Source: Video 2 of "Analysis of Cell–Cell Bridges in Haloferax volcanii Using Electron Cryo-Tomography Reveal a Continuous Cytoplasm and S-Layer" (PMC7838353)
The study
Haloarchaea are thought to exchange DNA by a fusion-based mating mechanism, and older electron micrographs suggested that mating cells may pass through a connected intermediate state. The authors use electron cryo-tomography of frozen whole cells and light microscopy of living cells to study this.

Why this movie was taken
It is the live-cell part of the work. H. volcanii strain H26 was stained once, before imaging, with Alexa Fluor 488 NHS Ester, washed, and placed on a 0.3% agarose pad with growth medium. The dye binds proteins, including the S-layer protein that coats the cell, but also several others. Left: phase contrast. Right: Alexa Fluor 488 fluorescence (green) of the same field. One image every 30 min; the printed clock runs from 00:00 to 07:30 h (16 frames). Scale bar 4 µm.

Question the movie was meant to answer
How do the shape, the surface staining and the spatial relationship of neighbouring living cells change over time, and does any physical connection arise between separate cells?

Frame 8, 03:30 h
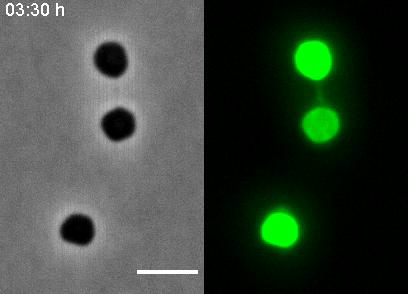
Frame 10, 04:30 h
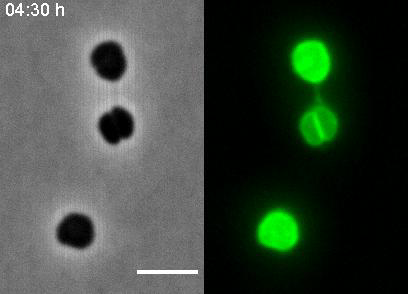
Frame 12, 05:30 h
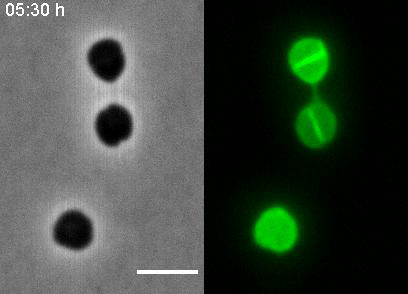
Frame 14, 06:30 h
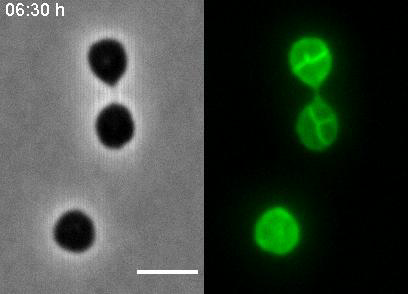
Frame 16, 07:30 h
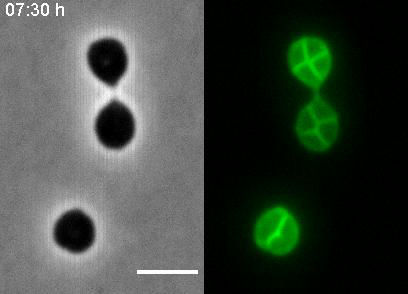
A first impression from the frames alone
Cells partition repeatedly inside one rounded outline, forming packets instead of separate daughters. Frames: septa appear at 04:30 h (middle), 05:00 h (upper) and 07:00 h (lower); the first notches then fill in and further septa meet them as a cross or Y. By 07:30 h phase contrast shows smooth, nearly single-cell outlines although fluorescence shows three to four compartments. Established: H. volcanii usually separates into daughters after division, and mechanical compression has been reported to induce tissue-like multicellular growth in this species. Inference: the agarose pad, the labelled coat or an incomplete S-layer split may hold daughters together, so septation and separation are uncoupled. Counting cells by phase contrast would miss these divisions.

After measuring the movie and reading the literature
Archaeal cells divide internally but stay stuck together
In one field of three dye-coated salt-loving archaeal cells under an agarose pad, all three grew walls across their interior and two became packets of about four compartments inside one smooth outline, a failure of daughters to part that the authors had already noted as a division defect.

The tests that would decide why these cells stay together are missing: there is no unstained cell, no unconfined cell, no membrane dye and no frame after 07:30. What follows is what can be seen in one field of three cells.

Haloferax normally grows, divides at midcell and parts. Here all three cells enlarged and built a bright wall across themselves without parting before the movie ended. Two of the three went on. The middle cell began with a bright spot and a notch at 04:00, had a wall at 04:30, and added side walls at 06:30 and 07:30. The upper cell ended in a cross. The lower cell stayed blank until 06:30 and split at 07:00, too late to show whether it repeats. The later walls meet the first at roughly 64-89 degrees. Both repeating cells reach four compartments at two thresholds, but the strictest gives three and one. The middle cell's outline dented by 0.11 µm and then became smooth while the wall stayed; the upper cell did the same more weakly; the lower cell had not yet smoothed. Phase contrast alone would miss these walls at the end. The upper cell's start is hidden by display saturation; the paper's Figure 5 shows it at 04:30.

The best reading is successive ordinary-looking division with failed or delayed separation. The same laboratory reports division planes on pads that are often perpendicular to the last. The compression-induced tissue programme fits less well: it needs a long undivided phase and then simultaneous walls under stiff pads, whereas here walls come one by one under 0.3% agarose. Against a fully regular division, two of three cells split unequally and the lower one was late. The dye-treated coat and the pad are both possible causes and neither is tested. The walls probably contain some older labelled envelope, because dye was given once and total signal was falling, but a wall seen edge-on would also look bright.

The paper already reports the core. Its text describes a fluorescent septum between cells "which do not separate", an unknown division defect sometimes seen in these experiments, and Figure 5 plots the crossed walls. The only other movie is a tomogram of a bridge, so repetition cannot be tested, and Figures 1, 2 and 4 show no septum. What remains is a fuller description of two cells and a practical warning that phase contrast undercounts such divisions.

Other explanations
1. Compression-induced "tissue" cellularization (PMC7617734). For: pad, polygonal compartments, S-layer material kept between cells. Against: there cells stop dividing, grow for about 12 h, then septate simultaneously, with pads of 1.5% agarose or more; here 0.3%, first septum at 4-7 h after little more than a doubling of area, sequential. About 0.1.
2. The dye treatment stiffens the coat and blocks parting. For: the same laboratory follows division on pads without this dye; defect seen in "these experiments". Against: NHS ester is monofunctional (established knowledge), so not an obvious cross-linker. No unstained control: untested. A cause, about 0.4.
3. Pad pressure alone keeps daughters apposed. For: low-percentage pads deform this species within a generation. Against: the same laboratory reports divisions on nutrient pads. Untested. A cause, about 0.35.
4. Surface folds, not septa. For: widefield, no membrane dye, kinked lines. Against: in the middle cell the line ends at phase notches; lines grow from one edge and persist. About 0.08.
5. Fading display unmasks older septa. Against: lower cell unsaturated and blank f11-f14, then septates; middle cell unsaturated and blank at f8. Explains only the upper cell's onset. About 0.03.
6. Delayed separation after 07:30. Cannot be excluded; frames end.

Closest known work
Nearest: PMC7838353 (opened; the source). Same cells; reports septa without separation as a division defect and plots the crossed septa. Left as new: only the description of repetition, the count, and the refilling of the notch in 2 of 3 cells.
PMC7617734 (opened in large part): compression gives clonal multicellular H. volcanii with S-layer material between cells; differs in a long undivided phase, simultaneous septation and stiff pads.
PMC8187382 (opened at keyword passages): same laboratory; division on nutrient pads, planes often perpendicular to the previous one; no stained coat, non-separation not described in the passages read.
PMC7157517 (opened at passages): S-layer glycoprotein recruited to midcell; follows newly made protein, not old labelled coat.
PMC8406309 and PMC10606840 (opened by keywords): nothing equivalent found in the passages returned.

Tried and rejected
Display saturation as the source of septum timing: accepted for the upper cell, rejected for middle and lower. Solidity as outline measure: too noisy (0.95-0.98 throughout); replaced by sub-pixel dent depth, which finds the visible middle-cell notch. Equal halves as evidence for division: dropped, true in 1 of 3 cells. Coat flow into septa: kept only as a weak inference, since edge-on geometry could explain the brightness. Total fluorescence of the middle cell before f8 discarded (frame-1 mask cut, saturation). Compression-tissue programme: poor fit in timing and order. Ten searches found no separate paper on packets of dye-coated H. volcanii.

